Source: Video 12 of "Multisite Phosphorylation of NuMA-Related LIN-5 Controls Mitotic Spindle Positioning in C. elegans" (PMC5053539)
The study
The authors change phosphorylated residues of LIN-5, a partner of the motor protein dynein, by genome editing in C. elegans. They test what the changes do to cell division, the spindle and dynein in larvae and early embryos.

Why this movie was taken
It is the wild-type control for meiotic embryos with altered or depleted LIN-5. One embryo is filmed during meiosis, in a single merged panel. Magenta is GFP::tubulin (microtubules, marking the meiotic spindle); gray is mCherry::DHC-1 (dynein heavy chain, tagged at its own gene). The caption mentions no RNAi, although the figure legend describes egfp RNAi for the set. Wide-field imaging, 100x lens, 20°C, one frame every 10 s (36 frames); no clock or scale bar. A blurred copy was subtracted from the images, so even, diffuse signal is reduced. Anterior is to the left.

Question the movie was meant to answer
Where are tubulin and dynein in a wild-type meiotic embryo, and do the spindle's shape, orientation or dynein signal change over time?

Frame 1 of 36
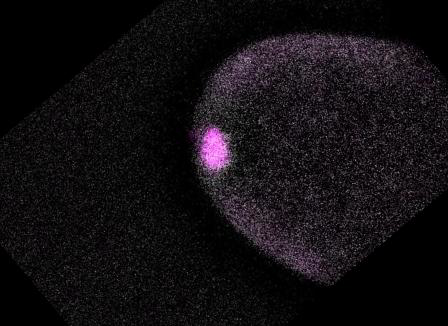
The newly fertilised C. elegans embryo is still completing the female meiotic divisions, with its spindle held against the anterior cortex. This spindle has no centrosomes. Work in other embryos shows that microtubules assemble around the chromosomes and are sorted into two poles, and that the bipolar spindle first lies parallel to the cortex. As APC/C becomes active, the spindle shortens and dynein gathers at its poles. Dynein, working with LIN-5 and ASPM-1, then turns one pole toward the cortex, so that one chromosome set can be discarded in a small polar body while the egg keeps nearly all its cytoplasm. This control shows how dynein and the spindle normally behave, for comparison with embryos whose LIN-5 is altered or depleted.

Here the spindle is a compact, tubulin-rich oval whose long axis runs roughly along the anterior cortex, so it has not yet rotated. That fits any stage from late spindle assembly to metaphase. Dynein overlaps the spindle faintly but forms no distinct caps at the poles; elsewhere it is diffuse, and background subtraction may hide more. A faint tubulin patch on the cortical side could be a first polar body, which would make this meiosis II, but one frame cannot settle that.

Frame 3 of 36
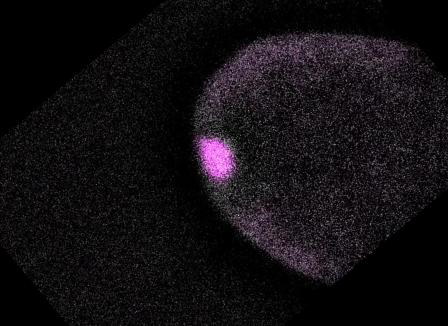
The spindle is probably still assembling: within 20 s it widens by about a sixth and gains tubulin, while its length barely changes. More of it may also be coming into focus, but its tubulin signal rises in total as well as in extent, so added microtubules are the likelier cause. This growth is the opposite of the shortening that follows APC/C activation and precedes rotation in other wild-type embryos.

Meanwhile the spindle slides along the anterior cortex by about a quarter of its length and tilts by roughly 20 degrees, bringing one pole close to the cortex while the other points slightly inward. A small part of that tilt follows the curve of the cortex, and the spindle could be shifting along its attachment site or being nudged by cytoplasmic flow. Dynein still overlaps it without forming polar caps, so a pre-rotation state remains more likely.

The faint tubulin patch stays near its original place at the cortex, now beside the cortical pole, and is weaker. Because it did not travel with the spindle, it is probably a separate structure. A first polar body remains plausible, but tubulin alone cannot confirm it.

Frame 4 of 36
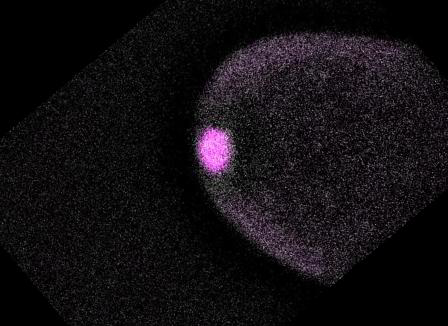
The spindle moves back along the anterior cortex and its tilt largely disappears within 10 s, so its long axis again runs almost parallel to the nearby cortex. This reversal weakens the idea that rotation had begun. In other wild-type embryos, rotation typically carries one pole to the cortex and leaves the spindle perpendicular to it. The spindle here is more likely rocking and sliding while still tethered side-on, perhaps pushed by cytoplasmic streaming. In other meiotic embryos, kinesin-1 drives such streaming.

The spindle is also slightly longer and wider, by several percent each, so its microtubule array is still expanding rather than showing the shortening that follows APC/C activation. Dynein still overlaps the spindle without forming polar caps, which also fits a stage before rotation. The faint tubulin patch can no longer be distinguished. The returning spindle may cover it or it may have left focus, so whether it was a polar body remains open.

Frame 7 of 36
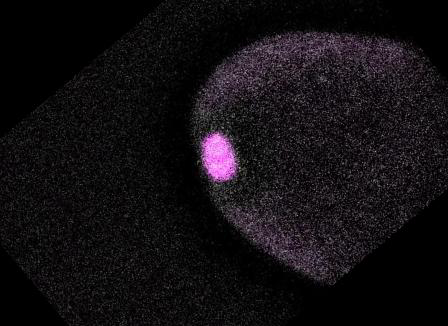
The spindle lengthens by about a tenth over 30 s while its width stays the same, and its total tubulin rises further. Swinging flatter into the focal plane would lengthen it without adding tubulin, so microtubule assembly is the better explanation. Growth at this stage means that the shortening linked to APC/C activity has not started. Dynein overlap with the spindle rises modestly as tubulin accumulates, still without polar caps, as if more dynein binds the larger array.

The spindle also drifts along the anterior cortex again, in small steps that total about a fifth of its own length, and its long axis tilts by a little over 10 degrees. The nearby cortex slopes the same way, so the spindle stays almost side-on to it and has not begun to turn one pole outward. This repeat of the earlier slide and tilt supports a loosely tethered spindle being carried back and forth, probably by cytoplasmic flow, although a shifting cortical attachment could look the same. The tubulin-poor zone beside the spindle could come from background subtraction, so it does not show real depletion. The possible polar body remains indistinguishable.

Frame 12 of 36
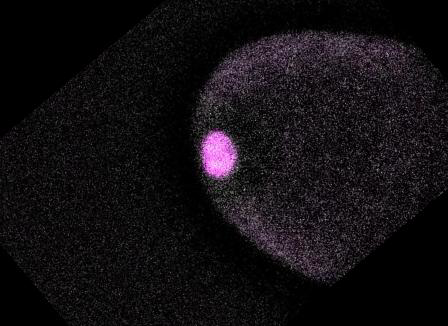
The spindle now stays almost in place on the anterior cortex for 50 s and rocks gradually back, losing about 10 degrees of tilt between frames 9 and 11. Earlier tilts came with sliding along the curved cortex; this one happens with little sliding, so the spindle can probably pivot a little on its attachment. It remains nearly side-on to the cortex, with neither pole turned outward, so rotation has not begun.

The spindle stops lengthening and becomes plumper, widening by about a tenth while losing a few percent of its length. Its tubulin content still increases, so this is not yet the loss of microtubules expected as a spindle shortens; new microtubules are more likely thickening an array that has reached its full length. A slight tip out of the focal plane could account for the small loss of length, but not for the added tubulin. Dynein overlaps the spindle unevenly, with pale patches that shift between frames, and forms no lasting polar caps. The system still fits a late-assembly or metaphase-like, pre-rotation state.

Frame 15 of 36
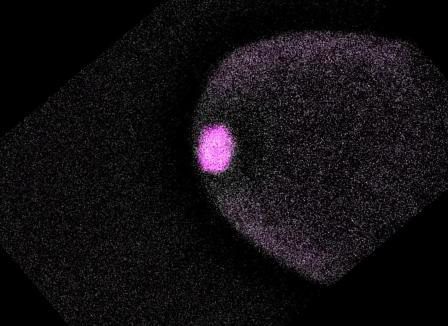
The spindle keeps pivoting in the direction it was already rocking, and over 30 s its axis swings past parallel to lean about 10 to 15 degrees the other way. It also slides back along the anterior cortex by roughly 15% of its length and sits slightly closer to it. Earlier tilts largely followed the cortical curve, but this one goes against it and brings one pole nearer the cortex. It could be the first sign of rotation, yet it is small and similar tilts have reversed, so continued rocking on the tether is as likely.

The spindle's ends become blunter, turning the oval into more of a barrel, while its length recovers slightly and its tubulin content still creeps up. Its microtubules may be ending in broader poles, though a slight tip in depth could look the same. The spindle has therefore not begun to shorten. Dynein still overlaps the spindle body without lasting polar caps, so the dynein build-up that accompanies rotation in other embryos is not evident yet.

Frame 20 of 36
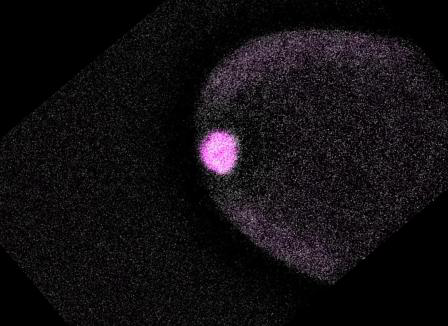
The spindle switches from growth to shortening, as wild-type meiotic spindles do once APC/C is active and before they rotate. Its tubulin content peaks around frames 17 to 18 and then starts to fall. Its length holds for the first 30 s, then drops by roughly a tenth over the last 20 s. The width does not shrink but grows by nearly a tenth, so the barrel becomes plumper and rounder. Microtubules are probably being lost or sliding closer together. A spindle tipping in depth would also look shorter, but that alone would not explain the widening and the falling tubulin.

Dynein overlap strengthens across the spindle body by about a third in the last 20 s, as shortening begins. It may be loading onto the spindle before gathering anywhere; the pale signal is a little stronger near one end in the latest frame, so polar accumulation is not established.

Meanwhile the spindle slides slightly along the anterior cortex, and in the last 10 s its lean falls back to nearly parallel with the cortex. The opposite lean at frame 15 was therefore more likely rocking than the start of rotation.

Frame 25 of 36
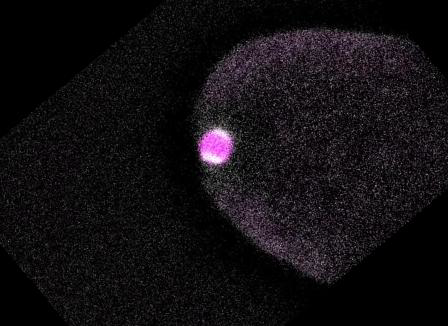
Dynein now builds up at both poles, the switch that accompanies rotation in other wild-type embryos, where it is weak on bipolar spindles and strong at poles by early anaphase (PMC8963883). One pole is slightly enriched by frames 21 to 22; within the next 10 s two polar caps appear and sharpen while the middle becomes relatively dynein-poor. In other embryos, APC/C activity lowers CDK-1 activity, which lets dynein and its dynactin partner gather with LIN-5 and ASPM-1 at microtubule minus ends. Redistribution is likely here, because the spindle's total dynein does not rise while the caps form, though exchange with the cytoplasm could contribute.

The spindle also shortens by about a quarter and narrows slightly, becoming almost round, and keeps losing tubulin. With both caps visible at opposite ends, tipping in depth is now a weaker explanation for the shortening begun by frame 20.

The pole-to-pole axis stays nearly parallel to the cortex until frame 24, then turns 20 to 25 degrees in the last 10 s, against the cortical slope, bringing one pole toward the cortex. Because it follows the caps, this is probably the start of dynein-driven rotation, although earlier tilts of similar size reversed.

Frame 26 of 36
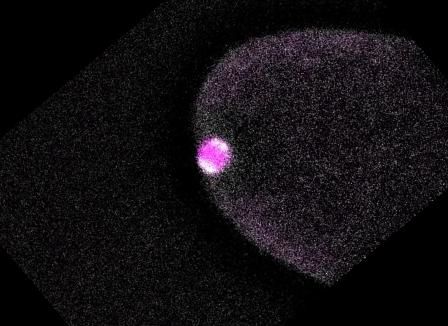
The spindle keeps rotating: its pole-to-pole axis, marked by the two dynein caps, turns about another 12 to 15 degrees in 10 s. This is no faster than in the previous interval, but the turn continues in the same direction and against the cortical slope, leaving the axis roughly halfway between parallel and perpendicular to the cortex. One pole now lies close to the cortex while the other points into the cytoplasm. This exceeds the earlier, reversible rocking, so it strengthens the case for dynein-driven rotation.

The whole spindle also slides along the anterior cortex by roughly a quarter of its length, toward the side of the cortical pole, and comes slightly nearer the cortex. Pole-bound dynein may be pulling on the cortex, but cytoplasmic flow could contribute to the slide, and no distinct cortical dynein patch is visible to show where force is applied.

The two caps are about equally strong. Small differences between them depend on how the cytoplasmic background, which is dimmer toward the cortex, is removed, so neither pole can be called dominant. The tubulin-rich body stays nearly round and becomes slightly smaller.

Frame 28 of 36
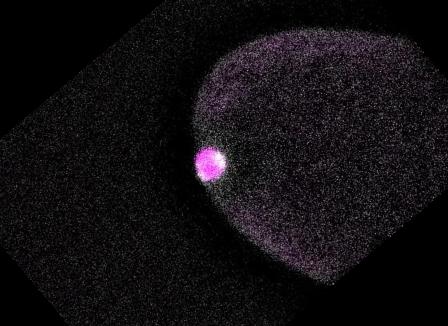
Rotation continues at about 12 to 17 degrees per 10 s, without clear slowing, and carries the spindle almost perpendicular to the cortex, with the dynein-marked inner pole well into the cytoplasm. The angle at frame 28 is less certain because the cortical cap has faded.

Dynein's balance between the poles shifts. The caps were nearly equal at frame 26; the inner cap then strengthens sharply by frame 27 and the cortical cap weakens, becoming faint by frame 28. Dynein may be leaving the cortical pole, or that pole may have tipped out of focus.

The spindle also moves in against the cortex as it turns, so the gap between its edge and the cortex falls by about half. In kinesin-depleted embryos, dynein can likewise carry a shortening spindle to the cortex (PMC13692239), so pulling from the cortical pole could drive both movements here, although no cortical dynein is seen.

The tubulin-rich body becomes slightly smaller, consistent with further shortening. In the last 10 s the spindle slides along the anterior cortex by about a quarter of its length while staying close to it, so its attachment persists while it turns.

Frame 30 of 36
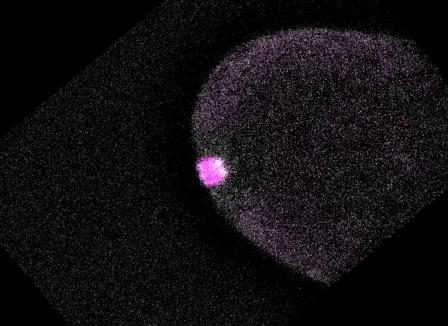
The spindle has finished rotating and now settles end-on to the anterior cortex. The inner dynein-marked pole keeps nearly the same direction over these 20 s, in contrast to its earlier swing, and points roughly perpendicular to the nearby cortex. In other wild-type embryos this orientation leaves one chromosome set facing the cortex, ready for expulsion. Chromosomes are unlabelled here, so anaphase cannot be timed.

The inner dynein cap dims and broadens from a compact patch into a band across that pole, while the cortical cap stays weak. The pole may be flattening as its microtubules spread or dynein begins to leave, though a small focus shift would look similar. The spindle loses about a fifth of its length along the pole-to-pole axis and rather less of its width, and its tubulin content falls clearly. Shortening therefore continues after the turn and leaves the spindle wider along the cortex than it is long.

The spindle still slides along the cortex in the same direction, by about a third of its width. Sliding that outlasts rotation weakens the idea that the two are one motion, and favours a contribution from cytoplasmic flow or a mobile attachment.

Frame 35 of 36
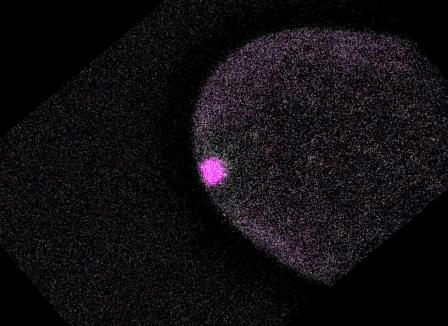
Dynein leaves the remaining pole once rotation is over, so its polar build-up is transient and brackets the turn. The inner band dims by frame 31, spreads into a faint, even signal by frame 32, and by frame 35 is no brighter than the surrounding cytoplasm. The tubulin edges stay crisp and the cytoplasmic dynein signal holds steady while the band fades in 20 to 30 s, so defocus or bleaching is an unlikely explanation. In other wild-type embryos, too, polar dynein falls by late anaphase (PMC8963883). It probably detaches here as polar microtubules are lost.

The spindle shrinks by about a tenth in both directions and stops shortening by frame 32, while its tubulin keeps fading. Other embryos show chromosomes parting as the spindle shortens, and elongation beginning once it is shortest (PMC10775986), so this may be late anaphase A. No elongation or split into two tubulin masses is visible, so polar body extrusion is not seen. Without caps the poles cannot be traced, but the body stays wider along the cortex than across it, which fits an end-on spindle.

The spindle also stops sliding but remains beside the cortex, so its anchorage there outlasts visible polar dynein. Sliding and dynein fade close together, which leaves a dynein contribution to that motion possible.

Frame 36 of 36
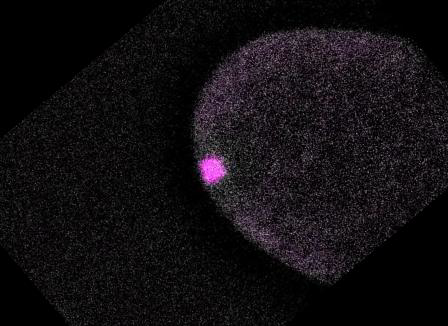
The spindle barely changes in this last 10 s. It stays a compact tubulin mass against the anterior cortex, slightly wider along the cortex than across it, with no renewed sliding, and its slight change in outline is no larger than the variation between neighbouring frames. Its tubulin dims a little further. Dynein does not return to either pole, which supports its loss after rotation as lasting rather than a flicker, at least to the end of the movie.

Tubulin still forms one mass, so the movie stops before any visible spindle elongation or polar body extrusion. Anaphase may already have begun, because in other wild-type embryos chromosomes start to separate while the spindle is still short, but they are unlabelled here.

Across this control, the spindle grows while rocking side-on, shortens, gains dynein at both poles, rotates and then loses that dynein. This order fits dynein acting at the poles to turn the spindle, but timing alone does not prove it, nor show LIN-5's part. Meiosis II is the likelier guess, given the early cortical tubulin patch and a full-length stage of only about 100 s, where other spindles hold steady for 7 min before APC/C-dependent shortening (PMC10775986), but it is not proven.

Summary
The female meiotic spindle has no centrosomes. It must turn one pole toward the cortex so that one chromosome set can enter a small polar body. In other wild-type embryos, APC/C activation lowers CDK-1 activity, the spindle shortens, and dynein gathers at its poles with LIN-5 and ASPM-1 to drive this rotation.

Here the spindle first grows. From 0 to about 170 s its tubulin roughly doubles and it widens by about 40%, reaching full length by about 60 s, while it slides and rocks reversibly, side-on to the anterior cortex. Dynein overlaps its body. It begins to shorten and lose tubulin between about 170 and 190 s. Dynein forms two polar caps at about 210–220 s, and the spindle starts to rotate at about 230–240 s. It turns roughly 65 degrees by 270 s, at about 10–25 degrees per 10 s, moves in against the cortex, and then holds roughly perpendicular to it. Polar dynein fades from about 270 to 310 s and is gone by 340 s. Shortening ends near 310 s. The spindle ends as a small tubulin mass at the cortex, slightly wider than long. Chromosome separation and polar body extrusion are not seen.

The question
The movie answers this clearly for the overall sequence and partly for the details. Tubulin marks one compact spindle at the anterior cortex throughout, plus a faint cortical patch in the first frames. Dynein overlaps the spindle body until about frame 22, concentrates at both poles in frames 23–27, mainly at the inner pole from frame 28, spreads and fades from frame 30, and is no brighter than cytoplasm by frame 35. The spindle changes from a growing oval (frames 1–10) to a plump barrel (frames 15–20) and a nearly round body (frames 24–27), then becomes wider than long as it shortens until about frame 32. Its orientation changes from nearly parallel to roughly perpendicular in frames 24–28.

The final angle is less certain once the caps fade, although the shape of the tubulin mass agrees with it. One control cannot show what LIN-5 contributes. In the study's LIN-5-depleted example the spindle also grows and shortens, but no polar dynein caps appear, which fits LIN-5 being needed for the caps.

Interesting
1. Shortening begins (frames 18–20) before distinct dynein caps form (frame 23), so early shortening may not need polar dynein. Confidence is moderate: tubulin starts to fall at the same time, and the spindle of the LIN-5-depleted example shortens without caps. Acute dynein inactivation with volumetric imaging would test this.

2. The two dynein caps are about equal until frame 26, then become unequal: the inner one strengthens at frame 27 and the cortical one fades by frame 28, as the spindle nears the cortex. Dynein may leave the cortical pole first as it docks. Confidence in the asymmetry is moderate, but low in its cause, because the pole could have left focus. Z-stacks with quantified dynein and a cortical marker, across many embryos, would show whether it recurs.

3. The spindle slides along the cortex before, during and after rotation, then stops as dynein fades, while remaining beside the cortex. Its anchorage may be mobile and separable from rotation. Confidence is high for the sliding and low for the mechanism. Tracking yolk granules alongside the spindle, with kinesin-1 or dynein depleted, would separate flow from motor pulling.

